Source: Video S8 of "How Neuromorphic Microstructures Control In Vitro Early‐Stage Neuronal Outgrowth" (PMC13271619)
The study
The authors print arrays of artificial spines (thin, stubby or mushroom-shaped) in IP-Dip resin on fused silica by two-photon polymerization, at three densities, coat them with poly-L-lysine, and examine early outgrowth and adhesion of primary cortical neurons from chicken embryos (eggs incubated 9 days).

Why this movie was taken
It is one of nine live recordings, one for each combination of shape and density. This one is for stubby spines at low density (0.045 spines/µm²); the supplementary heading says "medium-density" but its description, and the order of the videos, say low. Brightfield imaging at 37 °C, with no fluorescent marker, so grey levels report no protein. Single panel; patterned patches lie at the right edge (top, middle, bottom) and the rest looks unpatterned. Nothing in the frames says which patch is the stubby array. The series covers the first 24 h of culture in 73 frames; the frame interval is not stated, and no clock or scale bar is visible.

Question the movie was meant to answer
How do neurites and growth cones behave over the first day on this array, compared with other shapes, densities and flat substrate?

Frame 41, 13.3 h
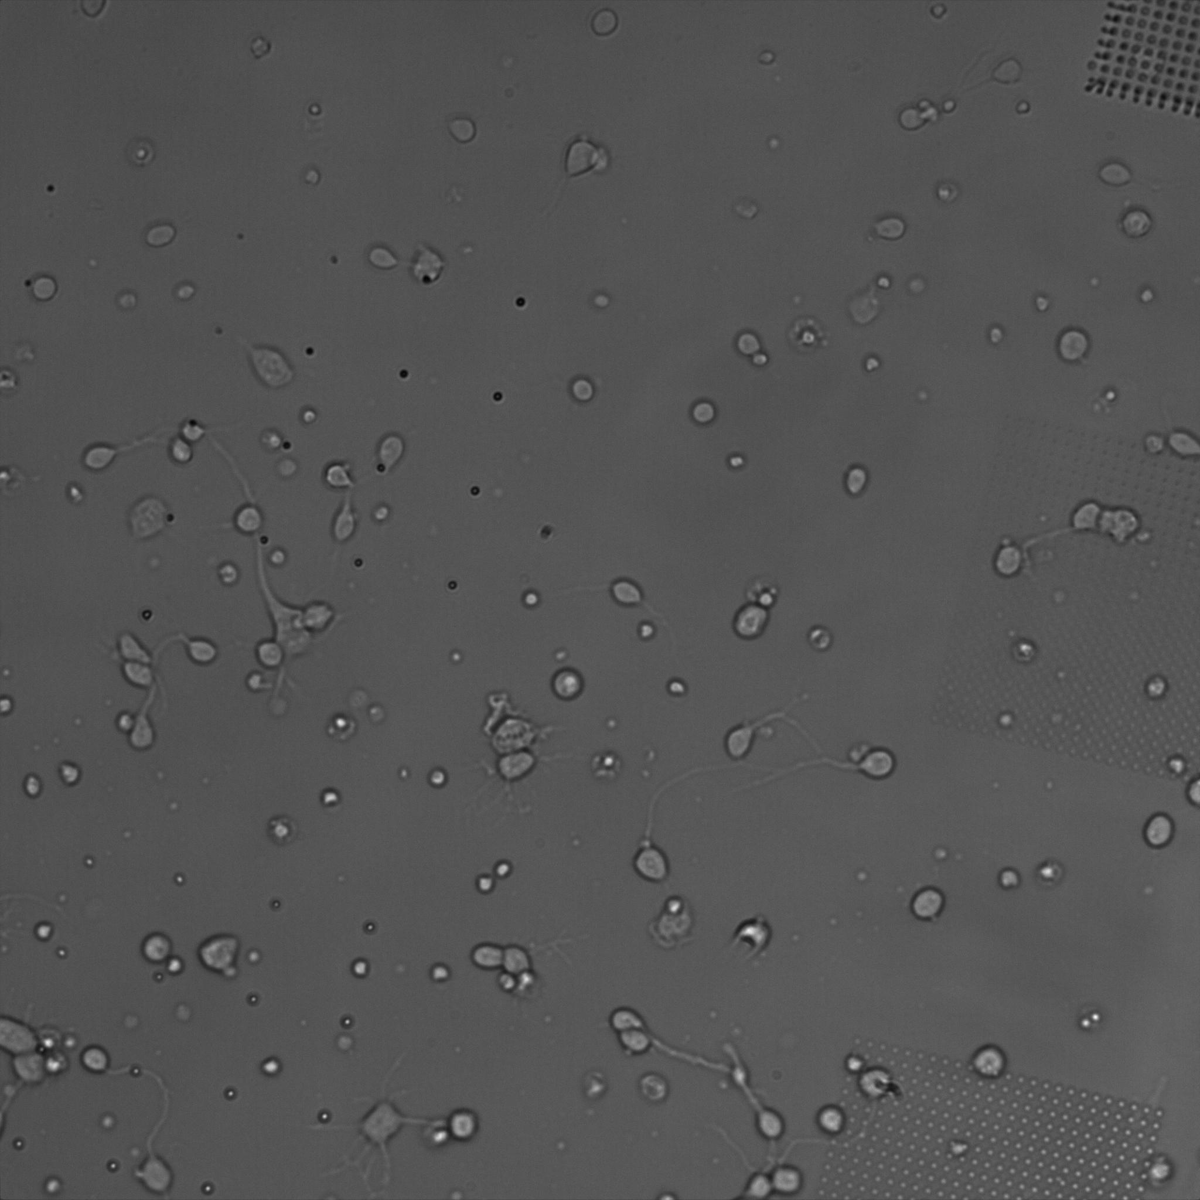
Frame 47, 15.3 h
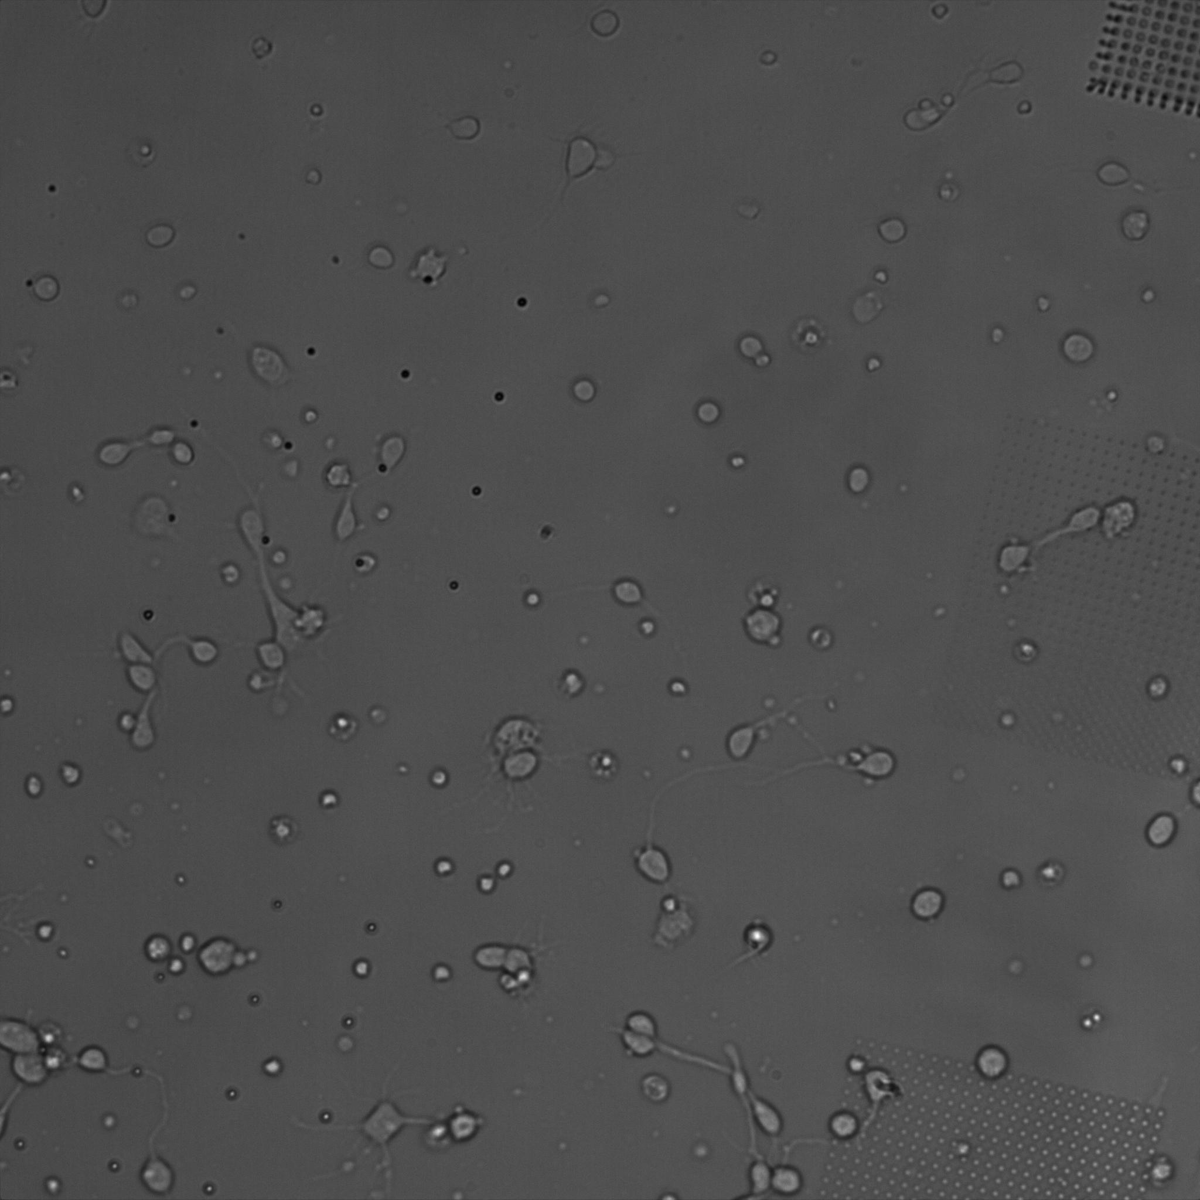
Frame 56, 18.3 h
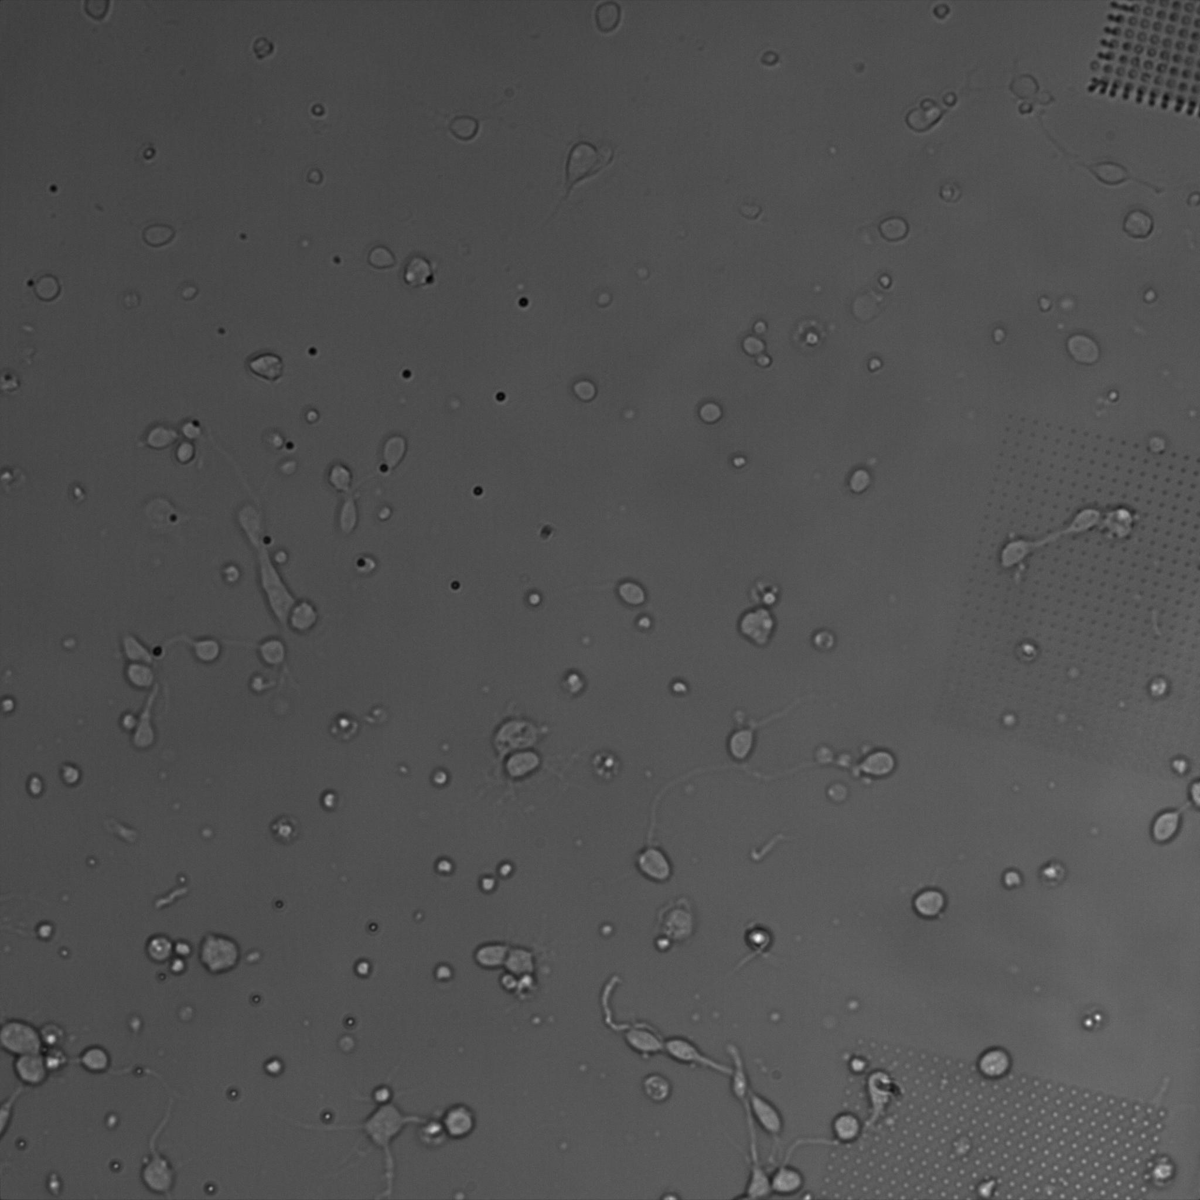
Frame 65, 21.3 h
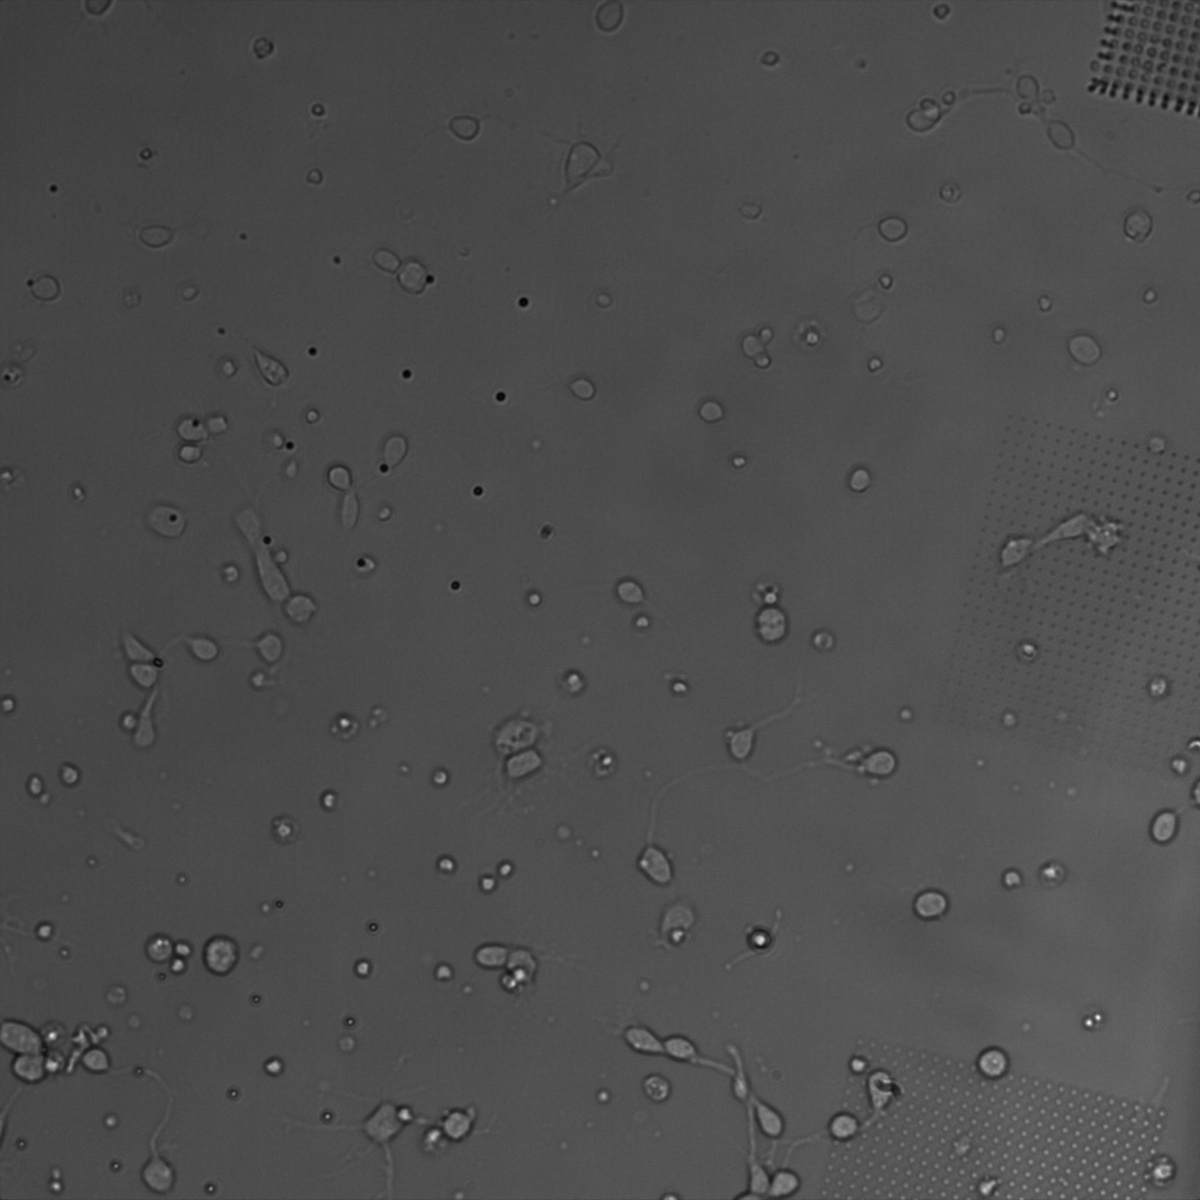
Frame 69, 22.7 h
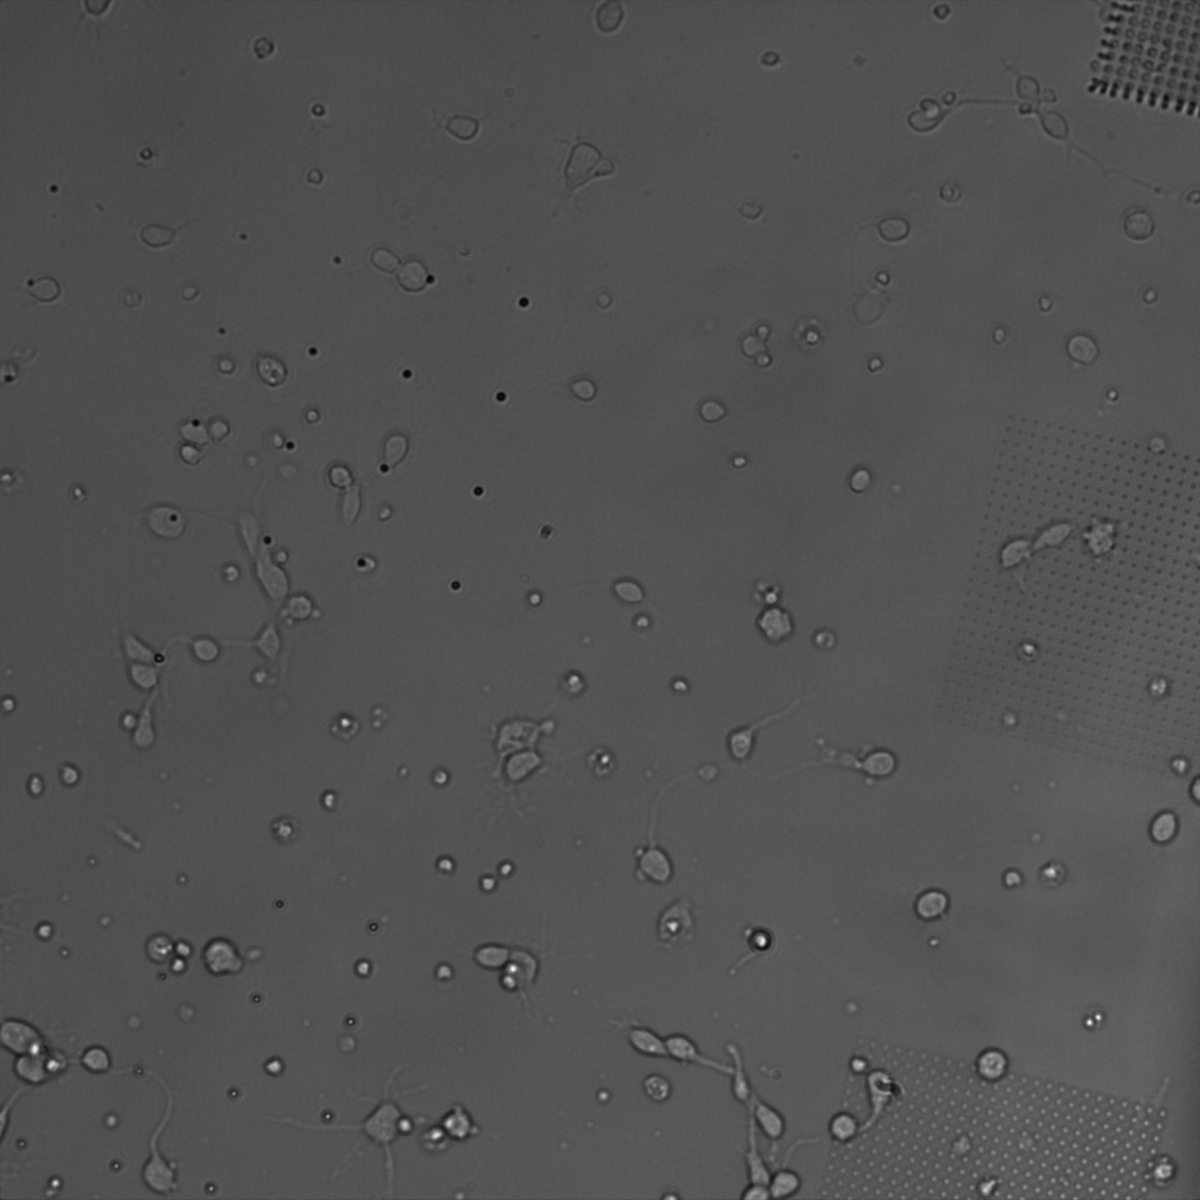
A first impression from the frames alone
A lattice dot leaves its position and lodges at a cell junction. Seen: one dark dot shifts more than a soma diameter toward the pair's processes between 17.7 and 18.3 h and is at their junction by 19.0 h, while neighbouring dots stay put. Inference: cells may have dislodged and hauled in a printed spine, which would be direct evidence of grip on a single structure and of the limits of resin anchorage. A loose particle that merely sat near a lattice site is the main alternative.

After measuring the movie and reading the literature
A printed spine breaks loose, joins two cells
One of 19 tracked plastic micro-spines in a sparse printed grid left its place about 18 hours into the culture and within about an hour lay some 14 micrometres away against two neighbouring cells, but what moved it is not known.

The observation holds: 1 of 19 tracked spines left its node, and the other 18 stayed within 1.9 px. The inference that cells hauled it out is untested, and the two checks the movie allows came out against it or empty: no process is seen touching the spine before release and it shows no lean.

The sparse dots are the experimental structure, not stray marks. Their spacing is about 7.5 times that of the dense patches, the ratio of the paper's 30 µm and 4 µm pitches, so this is a low-density array at about 0.31 µm per pixel. Which spine shape it carries cannot be read from the frames.

The spine sits 2.5-2.9 px from its extrapolated node, twice the scatter of the others but under 1 µm. It moves about 7 µm between 17.7 and 18.0 h, about 12 µm by 18.3 h, and then lies against the cleft of a cell pair to the end. Its old site stays empty (contrast 44 before, about 1 after). Drift or focus cannot give this, and a loose particle is unlikely.

Hauling by cells fits the destination, the path beside a neurite and a later return of 14-16 px against the direction in which debris drifts. Against it, spines pressed more closely by cells, one beneath a spread cell, never yield, and during the return the cell bodies barely move. Long floating filaments move mainly down the image, as the spine does, and a small one may have passed about 11 µm away in the release interval, though no collision is seen. With 20 min between frames, transport by cells and passive release with capture are about equally likely (45% each). That cells also broke the bond is less likely still (28%). Bond strength is unknown, so the event does not measure grip.

It did not recur in 4 of 4 other movies measured by the tracker that finds this case, nor by eye in a fifth; the high-density movies were not opened. Spines already lying down at frame 1 in two thin-spine movies show uneven anchorage early on. The parts of the paper read do not mention the event, but the image of Figure S8 was not seen. Printed pillars falling from untreated glass are known (PMC10456646). What remains is one real, ambiguous event, useful as a caution about resin anchorage. Faster imaging with a membrane label and fluorescent resin would decide.

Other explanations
1. Passive release or a knock, then drift and capture by the sticky cells: about 45%, not separable from hauling here. FOR: long debris filaments move mainly down the image, (688,656)->(656,778)->(608,996) over frames 53, 54, 56 and (647,549)->(719,768)->(793,944)->(846,1138) over frames 27-30, as does the spine. A small filament seen by eye at about (115,548) in frame 54 (not picked up by the detector) may be the one at (114,768) in frame 55; if so it passed about 11 µm from the spine in the release interval. AGAINST: that identity is inferred across 20 min; no contact with the spine was seen; the spine moves 7 then about 5.5 µm per interval, far slower than debris; no other tracked spine moved.
2. Loose particle lying near a node: about 3%. FOR: the dot is 2.5-2.9 px off its predicted node, twice the fit rms. AGAINST: similar look and contrast, fixed for 54 frames, no other spine at that node.
3. Drift, focus change or splice: below 1%; neighbours fixed, largest global step 0.8 px.
4. Other or mixed causes: about 6%.

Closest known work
PMC10456646 (opened at passages) is the nearest paper I opened: two-photon printed pillars on untreated glass fall and cluster after development because adhesion is insufficient, cured by silanisation. Same: weak printed-pillar bond to glass. Different: no cells, failure at development, another resin. What is left as new is only one case of loss during live neuron culture, ending against cells.
Not opened, abstracts only: PMC13648881, neural cells deflecting soft two-photon printed structures by design; PMC4624864, axon traction on substrates; PMC7490296, forces in neuronal migration. Four searches showed no report of neurons hauling a printed spine; the search is limited.

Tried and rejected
Pre-release bending: apparent 2 px shifts vanished with a whole-dot centroid. A second mover at (547,532): off-lattice and at the same camera position through the drift, so probably optical dirt. The first lost-spine scan missed the known case because it required two lattice neighbours, so it was discarded; a check gave no output; checks replaced them. Other sites flagged as lost were cells, or in S7 a spine still there. Automatic debris linking gave 22 loose pairs, 73% moving downward but only 45% mainly downward, so flow is not uniform and only the long filament tracks are used.

